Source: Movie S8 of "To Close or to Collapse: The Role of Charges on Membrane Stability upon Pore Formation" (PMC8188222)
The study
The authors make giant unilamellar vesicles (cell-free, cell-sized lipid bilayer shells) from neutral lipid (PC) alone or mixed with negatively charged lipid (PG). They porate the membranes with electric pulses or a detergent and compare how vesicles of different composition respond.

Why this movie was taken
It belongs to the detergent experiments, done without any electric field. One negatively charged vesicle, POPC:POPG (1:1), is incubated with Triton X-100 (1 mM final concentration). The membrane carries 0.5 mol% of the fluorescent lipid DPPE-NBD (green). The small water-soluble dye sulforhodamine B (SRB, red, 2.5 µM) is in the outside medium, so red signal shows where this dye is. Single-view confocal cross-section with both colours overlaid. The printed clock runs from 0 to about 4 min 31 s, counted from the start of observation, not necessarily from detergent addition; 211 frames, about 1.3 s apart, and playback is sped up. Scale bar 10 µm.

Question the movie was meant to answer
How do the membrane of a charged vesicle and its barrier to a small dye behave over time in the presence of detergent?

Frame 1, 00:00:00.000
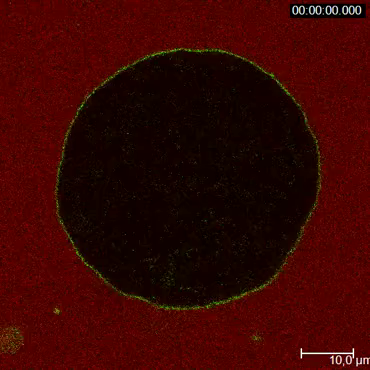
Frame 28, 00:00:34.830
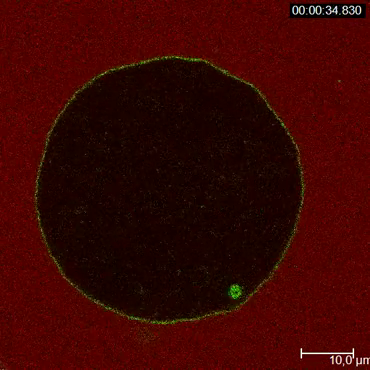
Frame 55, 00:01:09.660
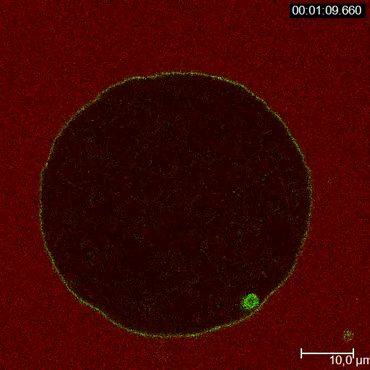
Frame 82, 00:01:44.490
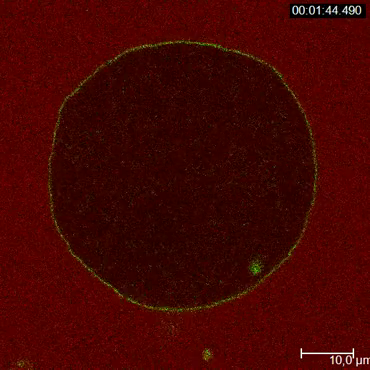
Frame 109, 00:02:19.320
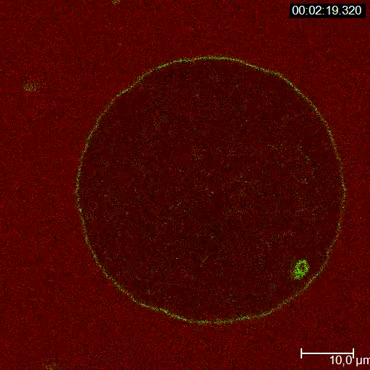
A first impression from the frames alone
Permeability to SRB accelerates for about three minutes while the membrane stays optically closed. In the earlier measurements, luminal SRB rises from about 21% to 90% of the medium by 2:54 and equalises near 3:20, with no plume or visible gap. A fixed set of pores would give an inflow that slows as the difference shrinks. The inflow instead stays nearly constant or quickens until late. A single pore able to sustain the mid-leak flux would need to be roughly 2 µm wide, and none is seen in this plane. Inference: many submicron defects accumulate or grow, so a long pre-failure stage exists in this charged membrane.

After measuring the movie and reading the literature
Detergent makes one vesicle leakier before it bursts
In the one charged lipid vesicle filmed with detergent and dye, the membrane became steadily more permeable to a small dye, about five-fold in two and a half minutes, with no hole visible in the imaged slice, and it burst after inside and outside had almost equalised.

Tests this claim needs but cannot have: no detergent-free run, second dye size, controlled dose, volume imaging or second vesicle exists among the paper's movies. Everything below rests on one of one vesicle.

A charged lipid shell in Triton X-100 might stay tight until it tears, or acquire a fixed set of holes and fill ever more slowly. This vesicle does neither. Dye is already entering in the first seconds. Inflow speeds up until the lumen is about half full, then falls by about 28%. Expressed per remaining dye difference, which cancels any dark offset, leakiness climbs from 0.0032 to 0.0185 per second between frames 1 and 124. A single exponential misses by 3.5 grey levels; an exponentially growing rate fits to 0.22. The rise survives plateaus from 82 to 90 and display gammas from 0.5 to 2.2. Later values are steeper but unreliable, because of the plateau and a gain step at frame 126.

The membrane looks closed in the slice: no real gap in 153 frames, the cuts at 77, 95 and 97 being stage moves. Inserted gaps prove the test only for 32 late frames; before that its sensitivity is uncalibrated. The only sector with a near-rim red excess is that of the small internal vesicle. A hidden hole is therefore not excluded. It would have to widen from about 0.6 to 3.4 µm, while visible macropores in Movies 6 and 7 expand within seconds. Leak spread over many unresolved sites is the better reading, but it is inferred, and dye dissolving through a softened bilayer would look the same.

The paper's plot of the same dye entering one electroporated vesicle, read by eye, gives a near-constant rate of 0.009 per second for 175 seconds. Against a clean contrast, that rate also rises above 0.85 filling, its large-dextran leak quickens late, and some contrast curves fall after a delay. Neutral and calcium-treated vesicles are also reported to become permeable before failing, so nothing here is shown to be specific to charge.

The most ordinary cause is detergent still reaching and loading the membrane; maturing defects at fixed dose cannot be separated from it.

The authors already conclude that submicron pores precede bursting. What remains new is the filling curve and its acceleration, in one vesicle. The movie also shows leakage before the stated 40 seconds and a vesicle nearer 50 than 30 µm. It is a modest, sound measurement that sharpens a published conclusion.

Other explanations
(1) Fixed set of pores: rejected by the fits in this vesicle, about 2%.
(2) One growing out-of-plane pore: not excluded by a single plane; a 3 µm pore crosses a given plane only about 6% of the time (inference), and the gap test's power before frame 125 is unproven. It would have to stay open for minutes, against rapid expansion of macropores in Movies 6 and 7 (remnants of membrane persist there beyond 9 s). About 9%.
(3) Display non-linearity, offset, bleaching, crosstalk: offset cancels in k, outside red is flat, rise survives gamma 0.5-2.2, luminal variance roughly linear in mean, gain step falls after the window used. About 3%.
(4) Imaging light damage (SRB/NBD photo-oxidation): no detergent-free movie. Fig. 2B, imaged repeatedly with SRB, shows no early acceleration, but its light dose is unknown. About 10%.
(5) Detergent still arriving by mixing, rather than the membrane evolving at fixed dose: not separable; a version of the favoured explanation and the likeliest reason for the smooth rise.
(6) Volume change: a 3.5% radius rise is about 11% volume, too small for a 5-fold change in k, but could bias the earliest k by up to about a third (inference).

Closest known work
NEAREST: PMC8188222 (source, opened): same movie; states pre-burst dye entry and submicron pores. Left as new: only the filling curve and the roughly five-fold rise in permeability, in one vesicle.
PMC9208007 (Tween-20, passages opened): detergent permeabilises ~200 nm vesicles before lysis, with a mono-exponential ensemble Ca2+ signal (0.10 /s); cites long-lived pores in giant vesicles under Tween-20 gradients. Differs in size, detergent and kinetics.
PMC10919074 (passages opened): leaky submicroscopic pores and bursting of POPG vesicles after electric pulses; no detergent filling curve in those passages.
PMC6332127 (digitonin, passages opened): giant-vesicle filling kinetics with an outside dye, cholesterol-dependent; curve shape not examined.
PMC11481189 (photo-oxidation, passages opened): lists nanopores, micron pores and explosion as rupture modes; no permeability-time curve seen.
PMC11603768 (iron oxidation, passages opened): leakage kinetics of small liposomes during oxidation; no detergent.
PMC12854627 (Triton on small vesicles, passages opened): swelling before solubilisation, not dye entry.
Mattei et al. 2017 on Triton X-100 permeabilisation and edge tension (cited) may hold similar curves; not found by search and not read.

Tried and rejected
First-pass rim tracker failed at stage jumps; replaced. First gap test gave 34-45% false gaps in the dim frames 1-124; replaced by comparison with an off-rim no-membrane level, whose power there was not calibrated with inserted gaps. The frame 77 gap and cut outlines at 95 and 97 are mid-scan stage moves. A time-averaged near-rim red hot spot (9-15% of the dye difference) sits on the bright internal vesicle; as a share it grows 0.026, 0.056, 0.087, which is roughly constant (about 1.5-2 grey levels) once multiplied by the shrinking dye difference, as green bleed-through would be (inference), but a plume at that exact spot cannot be excluded. Late k (after frame 126) dropped as plateau-sensitive. Darker lumen centre persists at that image position after the burst, so it is not a dye gradient. Rim fluctuations fall late, confounded by the gain step. Phase contrast in Movie 6 is stable before the pore but over only about 1.5 s.

